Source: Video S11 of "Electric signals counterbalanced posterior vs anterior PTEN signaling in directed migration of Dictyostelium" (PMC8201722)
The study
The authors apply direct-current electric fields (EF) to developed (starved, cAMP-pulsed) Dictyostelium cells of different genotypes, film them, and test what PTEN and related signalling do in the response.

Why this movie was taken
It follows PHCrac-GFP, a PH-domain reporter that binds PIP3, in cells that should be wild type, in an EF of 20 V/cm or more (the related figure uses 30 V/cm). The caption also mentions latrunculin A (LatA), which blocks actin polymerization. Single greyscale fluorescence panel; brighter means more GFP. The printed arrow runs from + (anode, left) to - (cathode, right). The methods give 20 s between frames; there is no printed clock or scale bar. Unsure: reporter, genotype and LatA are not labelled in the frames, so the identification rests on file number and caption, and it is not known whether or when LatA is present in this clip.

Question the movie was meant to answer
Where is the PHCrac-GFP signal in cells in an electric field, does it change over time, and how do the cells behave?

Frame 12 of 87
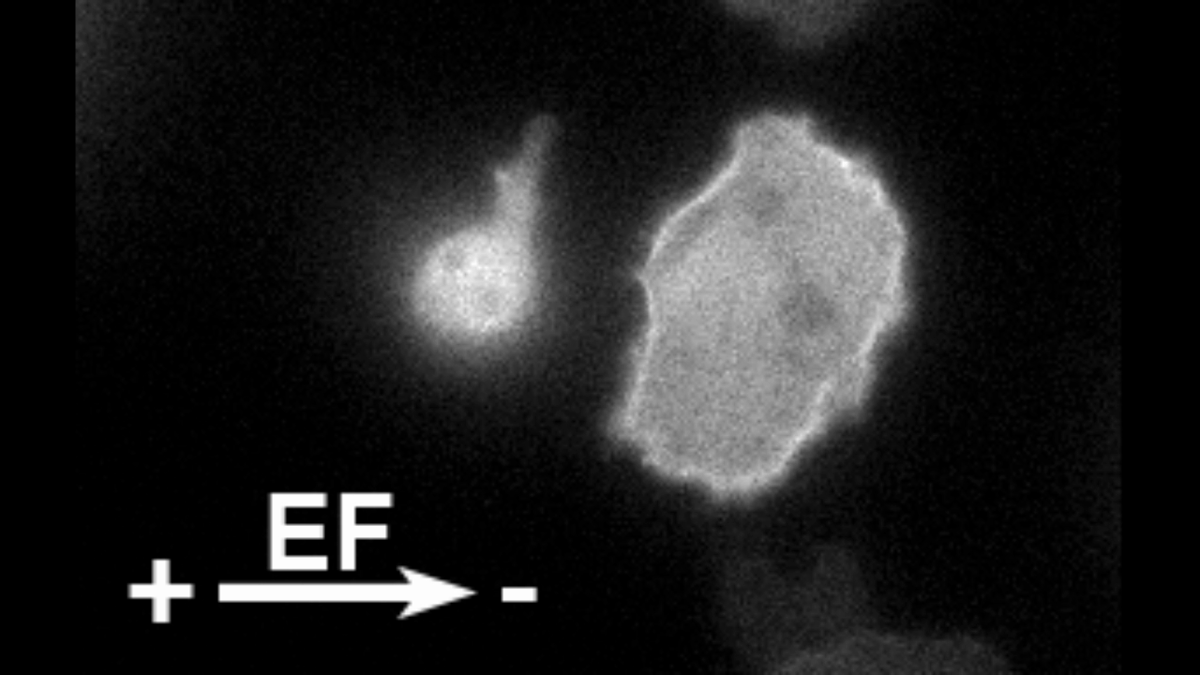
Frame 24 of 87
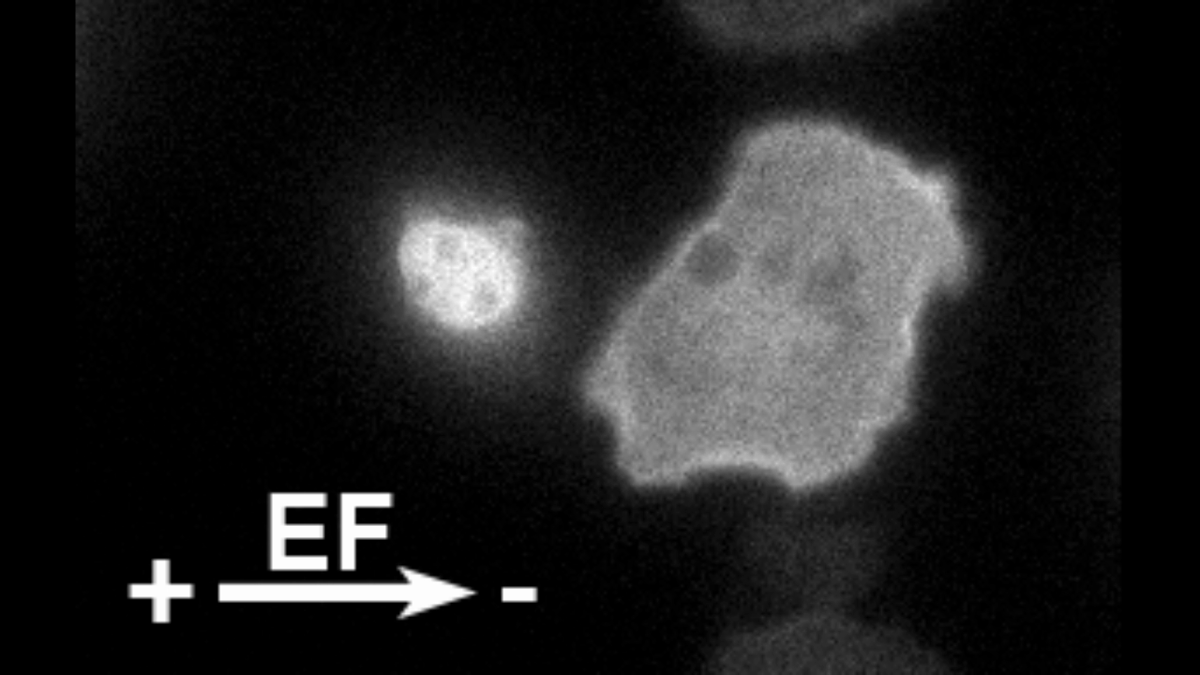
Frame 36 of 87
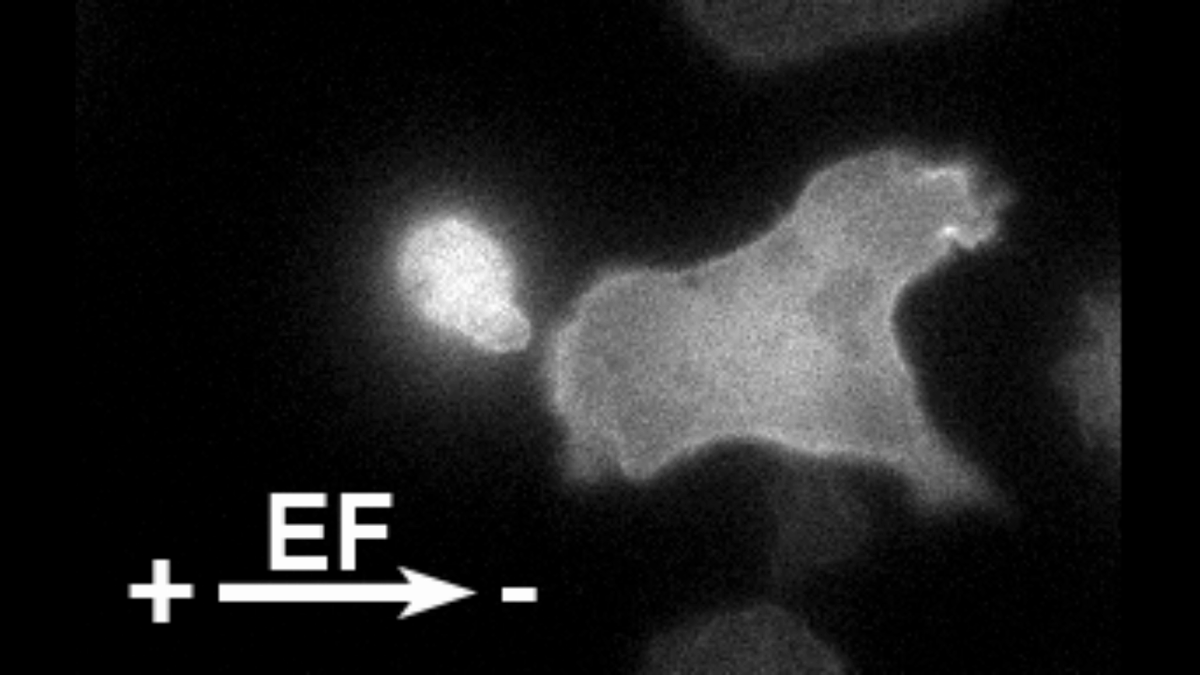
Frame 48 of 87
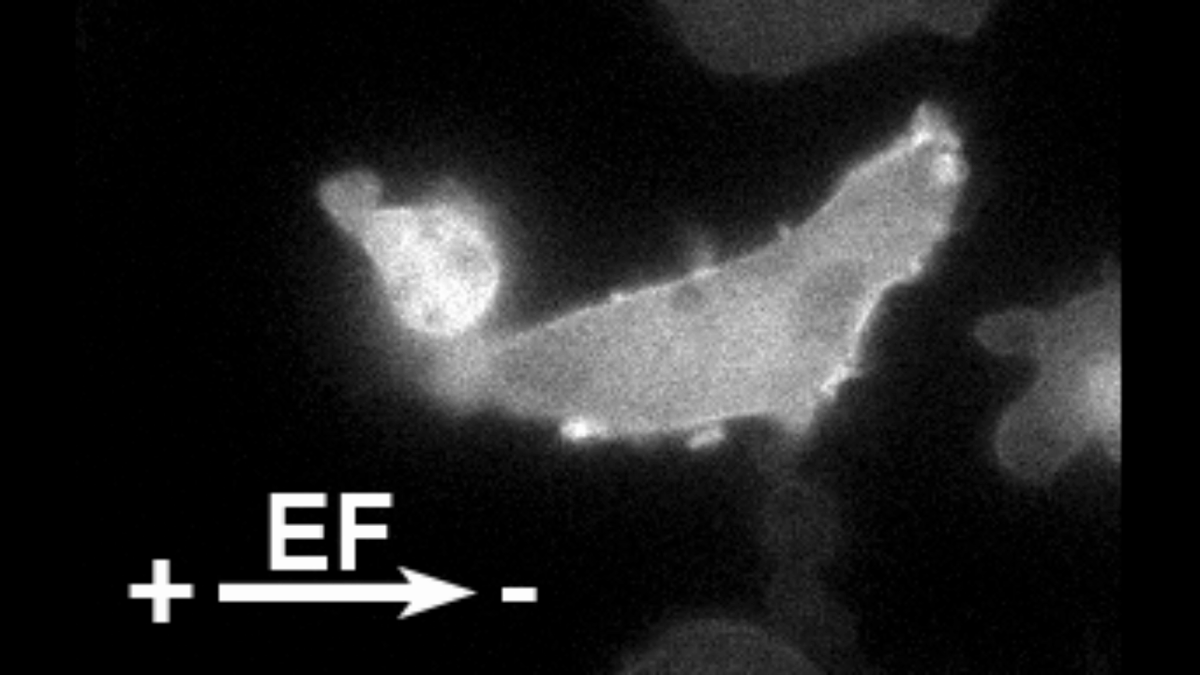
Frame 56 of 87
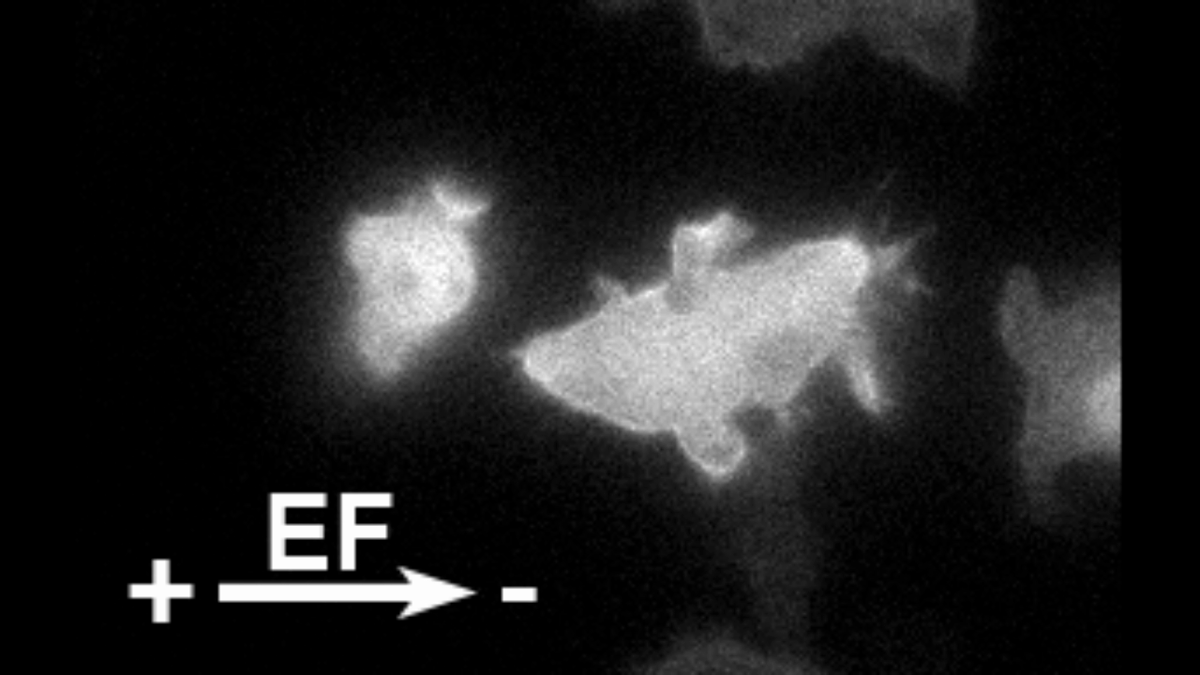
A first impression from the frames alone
The 'anodal front' may be attraction to the neighbour rather than a field response. Seen: the large cell's anode-facing lobe grows toward the small neighbour and its tapered end reaches it. The neighbour pushes a blunt bud toward the large cell in frames 33-36, before their signals overlap in frames 46-48. A late thin process of the large cell (frame 76) also points to the side where the neighbour lies. Established: developed cells secrete cAMP and chemotax to one another. Inference: a local cAMP source on the anode side could compete with the field, so competing fronts need not mean that loss of PTEN abolished directionality. The neighbour happens to lie anodal, so this clip cannot separate the two cues.

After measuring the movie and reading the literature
Amoeba's brief backward lobe met its neighbour
In one encounter between two PTEN-lacking amoebae in an electric field, the larger pushed a broad lobe toward the side where the other sat and touched or overlapped it, but new growth pointed at the neighbour in only 6 of 19 steps, so the clip cannot tell attraction from chance.

The reader asked whether an anode-facing front was drawn by a neighbouring cell instead of by the field. One encounter was counted, and it does not settle the question.

The clip is pixel-identical to the file of Video S12; its frames appear in Figs 5d and 6e,f labelled pten-. It holds 20 distinct images. The large cell's anodal edge advances from x=612 to 531 px in f16-36 and the gap closes. A small bud from the neighbour faces it at f32-36. The neighbour is bright and haloed, so contact is uncertain.

Results against a chance meeting come first. In f20-52, 5 of 8 steps favour the neighbour, mean share 22.5% against 11.1% for uniform growth; p is 0.029 by independent and 0.14 by common rotation, in a window chosen afterwards. In the pten- low-magnification movie, protrusions lean toward neighbours at 32-80 px: cosine 0.148, 30 of 42 tracks, 0 of 14 time-shifted maps as high, 2 of 14 away from the edge. Fig. 1g shows pten- cells regaining full electrotaxis at 30 V/cm, so missing PTEN does not by itself explain an undirected cell at this voltage.

Results for it: before contact 2 of 8 steps favour the neighbour, overall 6 of 19, with shares of 11.2% and 13.2%. The lobe forks at f40, one horn into empty space. The small cell mostly grows elsewhere, and the cells separate, though the gap narrows again at f76. At 20-32 px, the spacing most like this clip, pten- protrusions show no bias (0.017 against 0.001 +/- 0.068, 26 of 108 steps within 45 degrees). Figures 6k and 7n show near-uniform pten- pseudopods.

Single cases lean the other way: one wild-type pair turning fronts together and a lobe over a dim neighbour in Fig. S2A.

I put a chance meeting at about 50%, attraction at 30%. Growth and encounter are seen; cue and mechanism are untested. A secreted cAMP source would need cells with blocked signalling. The paper names caffeine and perfusion controls, not stated for this clip; others used cells unable to make cAMP, and contact following is known. The confound is therefore recognised. The neighbour lies at 159-178 degrees, almost exactly anodal, so the reader's caution stands. What is left as new is the far-neighbour bias, from one movie at 10 V/cm, among several bins tested, with imperfect segmentation.

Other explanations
1. Attraction to the neighbour by any cue, about 30% (raised). For: 5 of 8 steps in f20-52; brief bud; last step to f76; pten- bias at 32-80 px, with a weaker centroid trend there (0.091 against -0.005 +/- 0.053); one wild-type pair turning fronts together, field on (by eye); Fig. S2A lobe over a dim neighbour, lost by 200 s. Against: 2 of 8 steps pre-contact; second horn; small cell's other growth; separation; no pten- bias at 20-32 px, and cosine -0.152 at 20-26 px (5 of 45 within 45 deg); wild-type -0.162 at 20-32 px. The far bias was one of several bins tested, at 10 V/cm (Fig. 1 legend), with imperfect segmentation. A secreted cAMP source is untested; caffeine and perfusion are named for control experiments, not for this clip.
2. Contact or adhesion, about 12% as main cause of the f44-56 shape: the tapered end lets go by f52-56. It does not explain initiation.
3. A specific anodal field response, about 3%. Against: pten- cells are weakly or strongly cathodal and pseudopods near uniform.
Optical overlap could mimic contact but not lobe growth. About 5% other.

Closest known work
Nearest opened: PMC8201722 (same clip; near-uniform pten- pseudopods, caffeine/perfusion controls; no neighbour score). PMC8942472 (opened): electrotaxis in adenylyl cyclase-null cells, chosen to avoid chemotaxis; same confound recognised, different cells. PMC7213982 (opened): contact following in a non-chemotactic Dictyostelium mutant; neighbours steer on contact, no field, no PTEN loss. PMC3547869 and PMC9092214: abstracts only, not opened. Left as new: only the modest pten- neighbour-ward bias at 32-80 px in one movie, unreplicated.

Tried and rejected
My earlier statement that pten- tracks show no neighbour bias was too broad: it held for 20-32 px only, and I had left out the 32-80 px result. First phase segmentation took halos as cells (its 8-18 px cosine was 0.108 against 0.005 +/- 0.060); replaced. First angle table was contaminated by letters and glow; cleaned. MOESM13 is not independent. MOESM9 holds no pten- cells as labelled. f33-35 only repeat f32.

